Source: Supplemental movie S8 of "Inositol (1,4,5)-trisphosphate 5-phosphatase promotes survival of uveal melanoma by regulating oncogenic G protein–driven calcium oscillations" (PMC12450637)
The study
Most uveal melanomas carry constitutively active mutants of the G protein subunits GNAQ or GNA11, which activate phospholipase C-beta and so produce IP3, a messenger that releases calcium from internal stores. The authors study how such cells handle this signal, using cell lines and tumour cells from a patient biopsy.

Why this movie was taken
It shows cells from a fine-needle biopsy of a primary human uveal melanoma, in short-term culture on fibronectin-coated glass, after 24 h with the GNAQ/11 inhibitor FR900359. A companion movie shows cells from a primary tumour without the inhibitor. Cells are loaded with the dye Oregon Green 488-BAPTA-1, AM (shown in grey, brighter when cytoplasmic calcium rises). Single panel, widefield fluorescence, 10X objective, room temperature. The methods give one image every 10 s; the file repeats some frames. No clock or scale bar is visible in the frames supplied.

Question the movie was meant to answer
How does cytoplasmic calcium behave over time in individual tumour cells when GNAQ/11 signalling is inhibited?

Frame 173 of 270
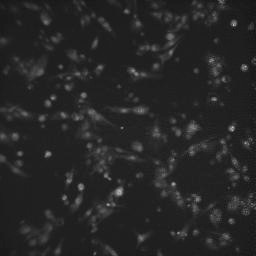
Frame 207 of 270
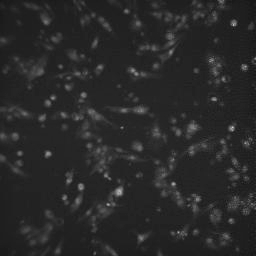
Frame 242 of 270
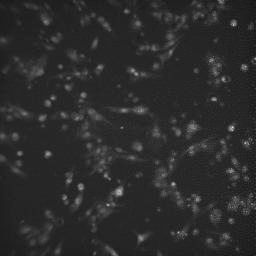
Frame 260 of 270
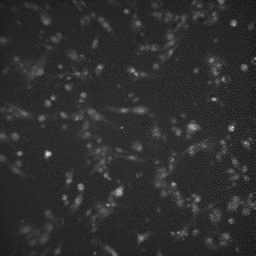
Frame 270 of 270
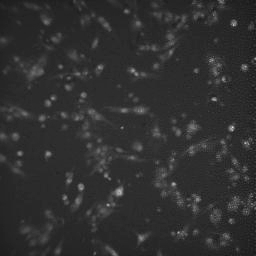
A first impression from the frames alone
Late, loosely synchronous burst of calcium transients in distant cells despite 24 h of Gq/11 inhibition. Seen: after about 23 min of near silence, the spindle cell (frame 231), the upper rounder cell (frame 231) and the isolated small spindle cell (frame 239) brighten and recover while most neighbours stay dark. Frame-by-frame notes count at least ten cells within about 2.5 min. Established: FR900359 blocks Gq/11 but not phospholipase C-gamma or calcium entry channels. Inference: clustering without a wave suggests a shared, diffuse trigger crossing threshold in a sensitive subset, such as accumulated light dose, ATP acting on P2X channels, or a temperature or medium change. The companion culture also starts quiet, so the inhibitor may partly delay activity under illumination as well as reduce its frequency.

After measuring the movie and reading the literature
Late shared calcium burst despite Gq/11 inhibitor
In one movie of inhibitor-treated eye tumour cells, 12 or 13 scattered cells each showed a calcium rise within about two and a half minutes after some 24 minutes with few events; what triggered them is untested, but a disturbance shared across the dish fits best.

First the limits. This was seen in one movie, no replicate of the FR-treated biopsy is supplied, and every test of cause (blockers, light dose, calcium-free medium, cell markers) needs new experiments.

Uveal melanoma cells with overactive Gq/11 oscillate in calcium; the paper reports that FR900359 abrogates this in biopsy cells. The first reader saw scattered treated cells flash together late in the movie.

The observation holds. The movie has 181 unique images over 30 min. Counting rises of at least two images, 4 occur in the first 24 min, 13 between 24.3 and 26.8 min, and 2 later; the burst count stays at 12-16 over twelve analysis settings. Two sites may be one cell, so 12-13 cells responded, about 6-13% of objects. Random or gently rising firing does not give such a cluster, but a steeply accelerating rate could, and the movie was selected because the burst was seen. Non-responding spots stay flat, which excludes a lamp or focus step. The rises resemble untreated transients in size but are shorter. The quiet period is not total: one cell fires at 11.8 and 28.8 min, and weak events at 19-20 min include one later responder.

The interpretation is partly supported. No clear wave is present, which suits a diffuse trigger. The background steepens fourfold about three minutes before the burst. I first read this as a strong clue; checking the other movies weakened it, because equal or larger changes occur in OCM-1A and calcium-free MP46 cells without a burst. A dish-wide disturbance remains my best explanation at about 50%, with accelerating independent firing, cell-to-cell ATP and partial loss of FR as rivals.

Accumulated light is possible but unproven. The untreated companion does begin quiet and then becomes and stays active, whereas MP46 cells in FR fire from two minutes and BRAF-mutant cells imaged for about 50 min show no burst. These are other cells. The idea that the inhibitor merely delays normal activity fits poorly, since only two events follow the burst.

The paper does not show this. Figure 5A stops at 20 min and Figure 5D counts only cells with multiple transients. Its conclusion that sustained oscillations need Gq/11 is not challenged. The nearest opened paper, PMC12222587, already shows calcium rises that can be independent of Gq/11 in other cells. What is left as new is the timing, in one culture: interesting enough for longer replicate recordings, not more.

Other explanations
1. Accumulated light dose as the specific shared trigger (about 20%, a subset of the best explanation). For: untreated S7 starts quiet, events per 2 min 0, 3, 10, 15, 29, 37, 47 and then sustained. Against: S4 (MP46 + FR) fires from 1.8 min and OCM-1A over about 50 min has 12 scattered events; different cells, unknown light doses, so not decisive.
2. Independent firing with a steeply accelerating rate, or chance plus selection of the movie (about 20%). For: 4th-8th power rises not firmly excluded; weak precursors at 19-20 min. Against: only 2 events follow; 17 first events drawn from S7 reached at most 12 in 160 s in 5,000 draws, 95th percentile 9.
3. Cell-to-cell messenger such as ATP (about 15%). For: borderline distance-lag trend, p 0.04-0.08. Against: no significant plane or radial order; silent cells between responders.
4. Partial loss of FR after rinsing (about 10%). Methods describe rinses and fresh FluoroBrite medium, with no FR re-addition stated in the passages read. Against: a brief cluster, not the sustained activity of S7.
5. Lamp, focus, drift or compression artefact (<3%): against it, flat non-responders, no negative events, multi-image rises.

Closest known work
Nearest opened: PMC12222587 (passages): Gi beta-gamma-triggered calcium rises in T24 cells can be independent of Gq/11, unlike in HEK293. Same: calcium signals can survive FR, by cell type. Differs: added agonist, no spontaneous burst. Left as new: only the time clustering in one FR-treated uveal melanoma biopsy culture.
PMC12450637 (source, passages): same cells; loss of sustained oscillations; no late burst.
PMC7948511 (passages): FR affects growth, RNA and expression in UM biopsies; one biopsy with wild-type Gq/11 did not respond; no calcium imaging in those passages.
PMC8718804 (abstract passage): blue light used for imaging alters PC3 motility, by intensity rather than dose; no match for calcium was returned.
PMC5601250, PMC7854243 (not opened, search abstracts): ATP evokes calcium signals through P2 receptors; in foetal astrocytes entirely P2Y, i.e. G-protein coupled.
Eight literature searches found no late loosely synchronous burst in FR-treated UM cells; absence from the open subset only.

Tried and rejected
Artefact tests (repeats, drift, negative events, non-responders, difference images): none explains the burst. Wave tests: not convincing. Search for sudden dye loss before the burst: large drops are ends of transients, with only minor drops in dim spots; cells outside the field untestable. Background breakpoint as a specific marker of the trigger: weakened, because larger slope changes without bursts occur in other movies. Light dose as a sufficient cause: not supported by S4 or OCM-1A. S3 cluster: one black frame. Side finding, a different claim: S4 (MP46 + FR) shows repeated transients at about 7 plotted sites of 75, despite the near-zero in Fig. 4E.

